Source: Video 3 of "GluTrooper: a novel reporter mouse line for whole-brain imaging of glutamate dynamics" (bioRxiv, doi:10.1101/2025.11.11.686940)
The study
The authors made a knock-in mouse that expresses the fluorescent glutamate sensor iGluSnFR3 after Cre recombination. They crossed it with Emx1-Cre mice, so that excitatory neurons of the cortex, hippocampus and olfactory bulb carry the sensor, and imaged it in slices and in living mice.

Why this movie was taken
It belongs to the slice tests of which molecule the sensor responds to. Acute brain slices received L-glutamate or its mirror-image form D-glutamate, each at 500 µM. Videos 2 and 3 are cited together as "L-glutamate vs D-glutamate"; from that order this is probably the D-glutamate slice, but the caption does not say so. The sensor sits in the cell membrane and brightens when it binds extracellular glutamate. There is one panel; the colours appear to be a false-colour intensity scale (dark purple low, orange-yellow high), though this is not stated. The brain region, frame interval, scale and moment of application are not given for the movie.

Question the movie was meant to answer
Does sensor fluorescence in the slice change when the compound is applied, and if so, where and how much?

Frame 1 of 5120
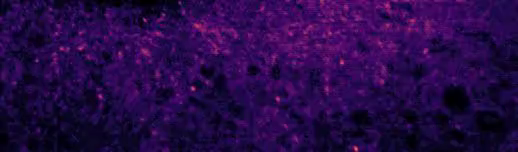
This living brain slice is a dense mesh of dendrites, axons and glial processes around neuronal cell bodies. Excitatory neurons carry iGluSnFR3 on their outer membrane, so the sensor reports glutamate in the narrow spaces between cells. Normally, synaptic vesicles release L-glutamate in brief pulses, and transporters, mostly on astrocytes, quickly clear it, keeping resting levels low. The sensor's binding domain derives from a bacterial glutamate-binding protein, whose pocket should favour the L-form. Bath application at 500 µM tests that selectivity: a bound ligand should brighten membranes throughout the perfused tissue, whereas a mirror-image molecule that does not fit should leave them near baseline, unless it makes neurons release their own glutamate.

The slice is probably at rest now, although the time of application is unknown. Sensor signal is low across most of the neuropil, stronger in one broad zone that may hold more labelled membrane or lie in better focus. The rounded dark gaps are probably cell bodies, whose interiors lack surface sensor, or unlabelled cells; the largest could be a vessel. Scattered bright spots could be dense sensor-bearing membrane, sensor aggregates or local glutamate release; one frame cannot separate these.

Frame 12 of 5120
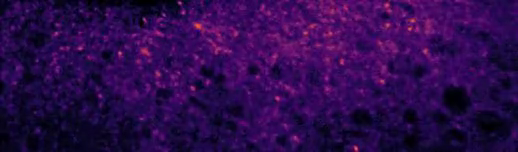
The slice shows no clear glutamate response over these eleven frames; the tissue still looks to be at baseline. The neuropil keeps its low sensor signal, with the same stronger zone, and no front or uniform rise crosses it as a bound ligand washing in should produce. Unlabelled cell bodies and the largest gap stay dark and in place, so the tissue has not visibly swollen or moved.

Most bright spots persist at the same sites, which favours lasting structures, such as dense sensor-bearing membrane or sensor aggregates, over single release events; in other work, iGluSnFR3 signals from one release fade within tens of milliseconds. The unknown frame interval keeps this tentative, and repeated release at one site remains possible. A few spots look brighter now, but the opening frame is blurred by compression and neighbouring frames flicker similarly, so I would not read this as glutamate rising.

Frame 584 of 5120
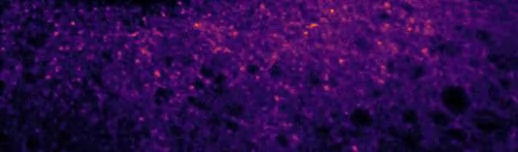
The slice shows no widespread glutamate response, but it does release its own glutamate in brief local bursts. At frame 55 a rounded patch in the brighter zone lights up to nearly three times its local level, is fading nine frames later and soon gone. A weaker patch follows near frame 109 and a stronger one near frame 163, each at a different place. Each spreads over many bright and dark points of neuropil, to roughly two-thirds the width of the largest unlabelled gap, so one bouton is an unlikely source. Glutamate escaping from a cluster of synapses or from glia, then cleared by transporters, probably explains them; it also shows that the sensor here can respond.

Across the rest of the neuropil, signal stays near its starting level and sags slightly, with no front or general rise, so the compound has either not arrived or is not strongly activating the sensor. Many bright spots hold their positions across more than 570 frames, which fits lasting sensor-rich membrane or aggregates. A few change slowly in opposite directions, and small unlabelled gaps sharpen or fade, as a slight focal shift would produce. The large gaps keep their size, so no swelling is visible.

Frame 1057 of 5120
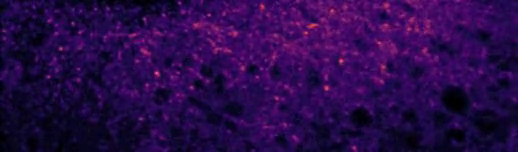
The slice again shows no widespread glutamate response between frames 584 and 1057, while a further local burst appears. At frame 766 a rounded cloud in the upper mid-tissue reaches about twice the local level and is gone nine frames later. Its speed and diffuse outline fit glutamate released from a cluster of sites and cleared, rather than focal drift. Elsewhere the neuropil dims by a few per cent, so any compound that has arrived is not raising the signal measurably; a longer baseline explains this equally well.

Other local changes are slow and run in opposite directions. Near the left side of the tissue, one spot brightens gradually over several hundred frames, then dims slightly, while a neighbour fades; a once-bright spot near the upper tissue edge also weakens. The thin oblique process seen earlier has become faint again, and a long unlabelled gap, perhaps a capillary or the interior of a thick dendrite, stands out more clearly among the cell bodies below. Slow focal drift, with some photobleaching, remains the likeliest cause. The large gaps keep their size, giving no visible sign of excitotoxic swelling.

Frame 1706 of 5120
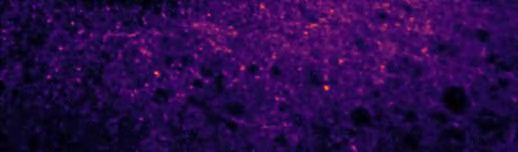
The slice still shows no widespread response through frame 1706, but local glutamate bursts continue. The strongest, at frame 1279, raises a rounded patch left of the brighter zone to nearly three times its surroundings and is gone by the next frames examined. It lies within a small fraction of its own width of the burst near frame 109, so this site probably releases repeatedly. Another bright patch appears at the upper tissue margin at frame 1504, with weaker ones near frames 1378 and 1675. The wider neuropil meanwhile dims slightly, which fits photobleaching or focus and is the opposite of what a bound agonist would produce. Without the application time, this still cannot be called insensitivity to the compound.

One spot in mid-tissue brightens gradually and stays bright, while a neighbour above it fades. That slow, lasting gain confined to one point contrasts with the bursts, and more likely reflects sensor-rich membrane or an aggregate moving into focus. The long unlabelled gap also becomes less distinct, consistent with drift.

At the left edge, a faint oval profile about the size of a cell body persists. It is probably a neuron holding some sensor inside or seen through its surface membrane, so not every cell body is a dark gap.

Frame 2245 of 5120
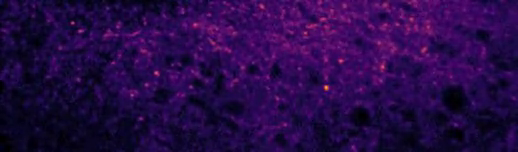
The slice gives no widespread glutamate response through frame 2245: neuropil signal slides to its lowest level so far, a few per cent below frame 1706. Only one clear diffuse burst stands out in the frames examined, a weak cloud in the upper mid-tissue near frame 1864 that lasts less than about 18 frames. If D-glutamate has already arrived, removal by transporters need not explain the lack of response. The substrates listed for excitatory amino acid transporters are L-glutamate and both forms of aspartate (PMC12036983), so D-glutamate is probably taken up poorly, and poor fit in the sensor's pocket would be the simpler explanation. With the application time unknown, continued baseline remains possible.

Individual bright spots again drift in different directions. On the left, several fade gradually while one near the upper tissue edge holds or brightens slightly; the spot that brightened earlier in mid-tissue stays bright throughout. Bleaching alone would dim them together, so a slow focal shift with some bleaching fits better. The large unlabelled gaps keep their size and place, giving no visible sign of swelling.

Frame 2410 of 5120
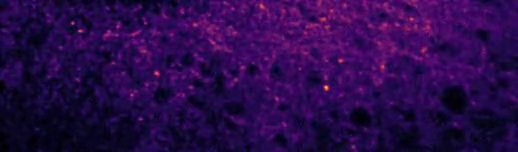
The slice begins to brighten. From about frame 2250 the long decline in sensor signal reverses, and by frame 2410 the whole field has gained about 4 per cent, with most of the gain along the upper tissue margin, especially at its left end. The gain builds over many frames and appears in the diffuse neuropil as well as in spots, so it is not frame-to-frame flicker. Slow wash-in of a weakly active compound could do this, either by binding the sensor or by making cells release some glutamate. A slow change in focus or tilt at the tissue margin could also do it.

A separate, much faster event occurs at frame 2368: a round cloud in mid-tissue reaches more than twice the local level and is almost gone nine frames later. It resembles the earlier local bursts, probably glutamate released from a cluster of sites and then cleared.

One of a pair of spots near the upper left tissue edge brightens while its partner holds steady. This gain began before the general rise, so sensor-rich membrane shifting in focus still contributes. The large unlabelled gaps keep their size, with no visible swelling.

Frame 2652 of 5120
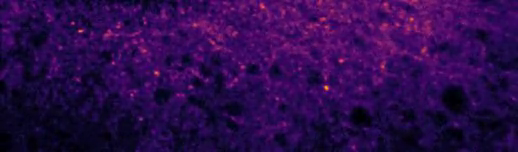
The slice now shows a slow, lasting rise in sensor signal across its upper half. The climb continues from frame 2410 and levels off by about frame 2600. The field as a whole ends about 10 per cent above its level just before the rise; the upper left margin gains about a third to a half, the upper right margin about a fifth, and the deepest tissue only a few per cent. No travelling front is obvious, since all regions pass their midpoint between about frames 2400 and 2500, the margin slightly ahead. The fine neuropil pattern brightens with the diffuse signal while the largest unlabelled gap stays dark, and the pattern does not shift abruptly. Brighter sensor on surface membranes therefore fits better than a sudden refocus.

A weakly active compound washing in, traces of L-glutamate in it, or glutamate released by the tissue could all cause such a gain. Slow tilt or tissue movement at the margin is not excluded, because the rise is so uneven.

One of the paired spots near the upper left edge keeps brightening and does not fall back, while its partner changes little. Just below them, a faint ring encloses a darker centre, probably a neuron's cell body outlined by sensor. The larger gaps keep their size, giving no sign of swelling.

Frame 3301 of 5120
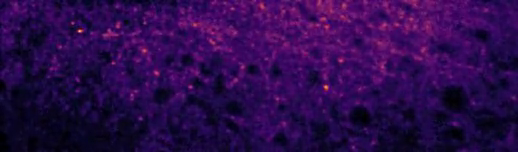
The slice holds its raised sensor signal on a plateau through about frame 3300, without a new general climb. The upper margin remains well above its level before frame 2250, while the deepest tissue has hardly gained. This persistence would fit a ligand still present in the bath, but equally a tissue margin that settled into a new focal position.

A diffuse glow left of mid-tissue near frame 3085 rises to nearly one and a half times the local level and has gone within about nine frames. Because it extends beyond the spot it surrounds and then disappears, it resembles a brief cloud of the tissue's own glutamate, released and then cleared by transporters, more than focal drift. It stands clearly above the noise between neighbouring frames. Such bursts came before the general rise too, so they need not be a reaction to the compound.

Elsewhere, a short thin process, probably a dendrite or axon, becomes clearer near the left edge, while some spots in the brighter zone fade, again fitting slow drift. The probable cell-body ring stands out around frame 2977 but is faint by the end, so it is less constant than I suggested.

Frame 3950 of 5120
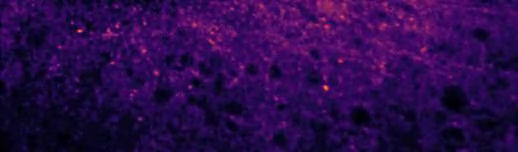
The slice produces its largest local burst soon after this interval begins. Signal at the upper tissue margin, left of the brighter zone, builds slightly over about 30 frames, then at frame 3349 flares to more than four times its local level across a patch as wide as the largest unlabelled gap. Nine frames later it has mostly faded, and it returns near baseline within about 30 frames. That rise and decay, spread over many neuropil points, fit a large release of the tissue's own glutamate followed by diffusion and uptake. The source could be many synapses firing together, glia or a damaged process at the cut surface; this signal cannot tell them apart. Smaller bursts follow near frames 3403, 3529 and 3754 at other sites in the upper tissue.

A separate diffuse patch at the upper margin of the brighter zone gains signal around frame 3300 and stays raised, with further brief peaks. Repeated release there or a local shift in focus could explain it.

The wider neuropil remains above its level just before frame 2250, most clearly along the upper margin, but is dimming slowly, at about the pace seen before the rise, so bleaching alone could account for the decline. The largest unlabelled gaps keep their size, so no swelling is visible.

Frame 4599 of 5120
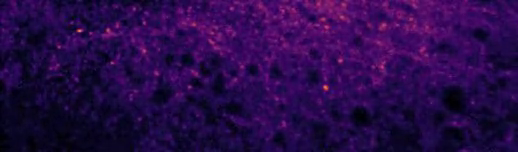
The slice keeps dimming slowly through frame 4599, although its upper margin is still brighter than before frame 2250; the deepest tissue has fallen below that level. No second general rise appears. The steady decline resembles bleaching and does not by itself show a compound washing out.

Local bursts continue. A small patch at the upper tissue margin, beside the brighter zone, brightens at about frame 4276 to nearly twice its local level, stays bright for at least 18 frames and has gone by about frame 4303. A repeatable signal in three successive samples is not noise. It is longer than most earlier bursts, so release there was probably sustained or repeated. Other clouds, near frame 4123 in deeper tissue and near frame 4393 in mid-tissue, show that release is not confined to the margin. They also show that the sensor still reports local glutamate, so lost sensor function is not the reason for the small general response.

A spot farther left is also slightly brighter around frame 4275 and dimmer again by the end, better fitting focus or repeated release than one vesicle's pulse. Large unlabelled gaps keep their size, with no visible swelling.

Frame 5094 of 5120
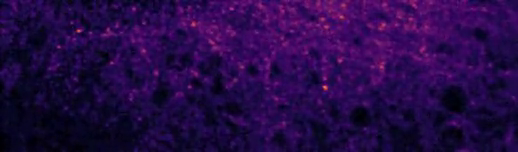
The slice ends this interval dimmer, with no new general rise and no clear local burst in the sampled frames. Signal falls slowly to about frame 5000, then by a further 4 to 5 per cent across spots and neuropil alike. A fall shared by all structures suggests bleaching or an imaging change rather than clearance from particular sites. The upper left margin remains above its level before frame 2250, whereas the deepest tissue is below it, so the earlier rise has not been fully lost where it was strongest.

If this is the D-glutamate slice and the rise marks the compound's arrival, 500 µM D-glutamate produced at most a modest, uneven gain. Weak binding, L-glutamate contamination, release of the tissue's own glutamate and slow movement of the tissue margin would each explain it. If the compound came at another time, its effect was too small to separate from the drift.

One spot near the upper tissue edge, left of the brighter zone, brightens a little after about frame 4800, only to a level it had shown some hundreds of frames before, fitting a shift in focus. The faint oval, probably a cell body, persists at the left edge, and the large unlabelled gaps keep their size, so no swelling is visible.

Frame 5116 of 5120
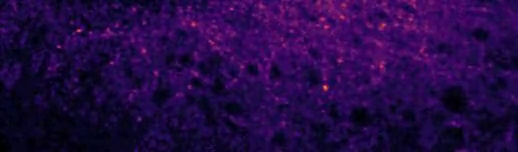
The slice shows no late rise in these last 22 frames; the slight general dimming that began near frame 5000 continues. The movie therefore ends after one slow, modest rise, strongest along the upper tissue margin, and many brief local bursts, but no strong brightening of the whole neuropil. If this is the D-glutamate slice and the compound reached it, iGluSnFR3 responds to the D-form at 500 µM weakly at most. That claim still depends on the unknown application time and on the L-glutamate control.

Individual bright spots hold their places and roughly their brightness over this short interval, and on the left some adjoin short, faint processes, probably dendrites or axons. This supports lasting sensor-rich membrane more than single release events for these spots. Below the largest unlabelled gap, a bright arc caps another dark, rounded profile throughout. It is probably a neuron's cell body with sensor in its surface membrane, which would mean that some dark gaps are sensor-expressing neurons rather than unlabelled cells.

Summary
Excitatory neurons in this slice carry iGluSnFR3 on their outer membranes, so the sensor reports glutamate between cells. The neuropil dims by about 10 per cent up to frame 2245, probably from bleaching with some focus change. From about frame 2250 it brightens slowly, levels off by about frame 2600, and stays raised to about frame 3300. Signal then declines slowly to the end, at about the pace seen before the rise, with a faster loss after frame 5000.

The slice also produces brief, rounded bursts, probably of its own glutamate. About 19 stand out, including frames 55, 766, 1279, 1504, 2368, 3349 and 4276. Most have faded within 9 to 18 frames; the largest, at frame 3349, exceeds four times its local level and spreads as wide as the largest dark gap. Bursts occur before and after the general rise at similar rates. Most persistent bright spots instead change slowly in different directions, fitting sensor-rich membrane or aggregates moving in focus. Large dark gaps keep nearly the same size, so no swelling is visible.

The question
Fluorescence does change, but modestly and unevenly. Between about frames 2250 and 2600, the field gains about 10 per cent on the display scale. The upper left margin gains about a third to a half, the upper right margin about a fifth, and the deepest tissue a few per cent. Neuropil texture brightens while the largest gap stays dark, which favours a sensor signal, but slow tilt or movement of the tissue margin is not excluded. These are display values, not calibrated ΔF/F.

The companion Video 2 shows what a strong response looks like: signal there begins to rise near frame 100, fills much of the neuropil to the top of its display within a few hundred frames, then clears. This supports Video 2 as L-glutamate and this movie as D-glutamate. The two use different slices and clearly different display ranges, so their sizes cannot be divided. With the application unmarked, the late rise may be weak binding of D-glutamate, L-glutamate contamination, release from the tissue, or movement. Strong, slice-wide activation did not occur, and the bursts show that the sensor could respond.

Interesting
First, the bursts may be glutamate escaping from clusters of synapses, from glia or from damaged processes. Two, at frames 109 and 1279, share almost the same site, which suggests a release hot spot. Confidence is high that they are real transients and moderate that they are glutamate. Tetrodotoxin to block spikes, removal of calcium, and TBOA to block uptake would test the source; longer bursts with TBOA would implicate glutamate.

Second, the slow rise is steepest at the tissue margin and its midpoint comes slightly earlier there than deeper. This could mark a compound entering from the bath. Confidence is low. Marking the application, adding a glutamate-insensitive reference label and repeating with buffer alone would separate ligand, focus and pressure effects; washing the compound out should reverse a ligand effect.

Third, a diffuse patch at the upper margin of the brighter zone stays raised from about frame 3300, with brief peaks on top, and is separate from the frame 4276 burst. It may be an area of repeated release or a change in focus. Confidence is low. A depth stack during imaging, with uptake blocked, would distinguish them.

